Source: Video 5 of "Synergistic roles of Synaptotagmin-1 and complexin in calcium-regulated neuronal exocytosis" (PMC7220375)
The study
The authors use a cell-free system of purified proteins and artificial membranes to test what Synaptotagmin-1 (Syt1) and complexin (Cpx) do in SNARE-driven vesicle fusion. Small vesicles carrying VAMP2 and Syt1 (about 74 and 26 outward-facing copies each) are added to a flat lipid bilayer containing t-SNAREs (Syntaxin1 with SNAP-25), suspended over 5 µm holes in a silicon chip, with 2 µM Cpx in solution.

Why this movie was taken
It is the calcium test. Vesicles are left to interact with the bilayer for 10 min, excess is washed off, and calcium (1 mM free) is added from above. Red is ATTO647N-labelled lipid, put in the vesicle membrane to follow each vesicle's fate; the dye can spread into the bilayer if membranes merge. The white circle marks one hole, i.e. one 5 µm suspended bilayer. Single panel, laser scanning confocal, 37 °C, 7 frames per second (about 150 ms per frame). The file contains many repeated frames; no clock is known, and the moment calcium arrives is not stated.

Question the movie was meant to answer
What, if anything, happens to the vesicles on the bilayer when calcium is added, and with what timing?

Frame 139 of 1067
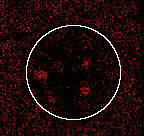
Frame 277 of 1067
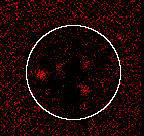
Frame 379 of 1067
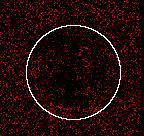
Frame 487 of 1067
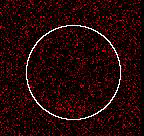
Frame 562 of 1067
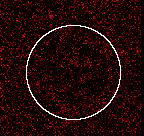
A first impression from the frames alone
Long-stable docked vesicles lose their concentrated lipid almost together at calcium, in a right-to-left order that starts by the caption image. Seen: three vesicles hold fixed sites until at least frame 334. In the caption image (365) the left-hand vesicle is still compact, the lower right one is gone and the upper right one is reduced to loose grain. By 379 the left-hand one is gone too. Established: calcium-bound Syt1 can release clamped SNAREs in well under one 150 ms image. Inference: group fusion is the best reading. The order may reflect calcium arriving from one side, chance latency, or disturbance by the addition. Right-side losses by the caption image mean the caption is not a precise zero for this membrane, so the movie gives an upper bound on synchrony rather than a latency.

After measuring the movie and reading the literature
Two vesicles merge a fraction-second apart at calcium
Around the time calcium is added, two of three docked vesicles in this one hole lose their dyed lipid 0.3 to 0.4 seconds apart, while the third keeps about half of its dye; the paper reports this calcium-triggered fusion and its own graph appears to plot these two vesicles.

What cannot be tested comes first: this hole has no calcium indicator and no buffer-only control, and none of the four other movies contains calcium. So the movie shows when dye leaves vesicles; that calcium caused it rests on the paper's other experiments.

Vesicles clamped by Syt1 and complexin sit still until calcium arrives. In this hole, 2 of 3 main vesicles lose essentially all their compact signal and 1 of 3 loses only about half. The left vesicle is intact through file 361, spreads at 369 and is gone at 373. The lower-right one is gone by the caption image, 365. Three separate measures put its loss 2 to 3 images (0.3-0.4 s) before the left one, with intervals excluding zero. The upper-right one keeps its site for many seconds, well above 60 empty control sites, and its timing cannot be ranked against either neighbour. The first reader's "all vesicles" and three-site order therefore reduce to one ordered pair.

One measurement went against an early start. In a fixed region the lower-right vesicle weakens three images before the caption, but following its peak shows a displaced, compact spot only just below its baseline range (52.1 against 53.0). Rising dye in the hole at the same images, with a dip after, makes a pre-caption onset probable, not proven.

The best explanation is ordinary calcium-triggered lipid mixing. In-hole dye rises while the outside stays flat, the single vesicle of the no-calcium movie persists, and in the paper most clamp-mutant vesicles stay docked after the same addition, which argues against disturbance. A lateral calcium front is unlikely, since calcium crosses 2.4 um in milliseconds (established), but two vesicles cannot test direction. Later work with this assay finds ~70% of fusions within 300 ms of the first signal while calcium takes ~750 ms to rise, so this stagger is expected.

The reader rightly distrusted the caption as zero. Figure 2A appears to plot this hole: green dots match the left vesicle well (r = 0.97), blue dots match the lower-right one marginally (r = 0.88, shuffled maximum 0.84). On that match, the figure's calcium arrow precedes the caption by 0.7-0.8 s and both losses follow it. The figure shows blue falling first although its legend says synchronous. These are points read by eye.

The event is in the source paper. What remains is a caution about taking latency from this movie; the paper's 110 ms constant, from about 1000 vesicles, is untouched.

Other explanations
(a) Calcium arriving from one side: about 3%. Diffusion over ~2.4 um takes milliseconds (established), too short for 0.3 s. For it: right-side background is raised first at file 357 (23.4 v 15.8; left 14.5 v 12.3), also explained by LR's own or rim dye. Untestable with two vesicles.
(b) Disturbance, detachment or focus shift: about 7%. For it: LR is displaced ~0.2 um at 357-365, never by 4 px before. Against: dye enters the bilayer, UR keeps its place, clamp-mutant vesicles mostly survive the same addition.
(c) LR fused spontaneously just before calcium: about 8%. Against: rare without calcium. Not excludable with uncertain zero.
(d) Bleaching or display artefact: about 2%; flat baselines.
Sub-explanation, compatible with the best one: two vesicles under one spot could give LR's ramp and UR's half-loss; not resolvable here.

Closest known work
Nearest: PMC7220375, the source (opened): same event, apparently the same two vesicles plotted. Left over: the 0.3-0.4 s L-LR delay, UR's retained half, and the caption/arrow mismatch are not commented on in the passages read.
PMC11685451 (opened, passages): same assay; ~70% fuse within ~300 ms of first calcium signal, ~90% within 5 s, calcium reaching 100 uM over ~750 ms. Already accounts for sub-second staggering; pooled data, lower calcium.
PMC9020821 (opened, passages): tau ~11 ms after local calcium at 13 ms frames, the per-vesicle zero lacking here.
PMC3514886 (opened, passages): immediate, delayed and hemifusion-only outcomes; bears on UR's partial loss, different geometry.
PMC6349546 (opened, passages): calcium-sensitive Syt1 clamp, minute-scale end points.
PMC4130161 (abstract only): complexin synchronises triggered fusion.

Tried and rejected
Ramp fits with bootstrap in three region types (fixed, peak-following, wide): L-LR order survives all; UR order fails in all.
Abrupt LR loss well before the caption: weakened by peak-following (52.1 v baseline minimum 53.0), so dropped as a firm claim.
Quadrant backgrounds for a sweep: early right-side rise, not attributable to calcium.
Dye budget: in-hole gain ~109,000 v ~34,000 summed spots. The three spots alone do not account for the rise; rim vesicles, clipping and dequenching can, so not claimed as new.
Late flash at file 931-937 appears away from UR, then near it: likely a new arrival, not pursued.

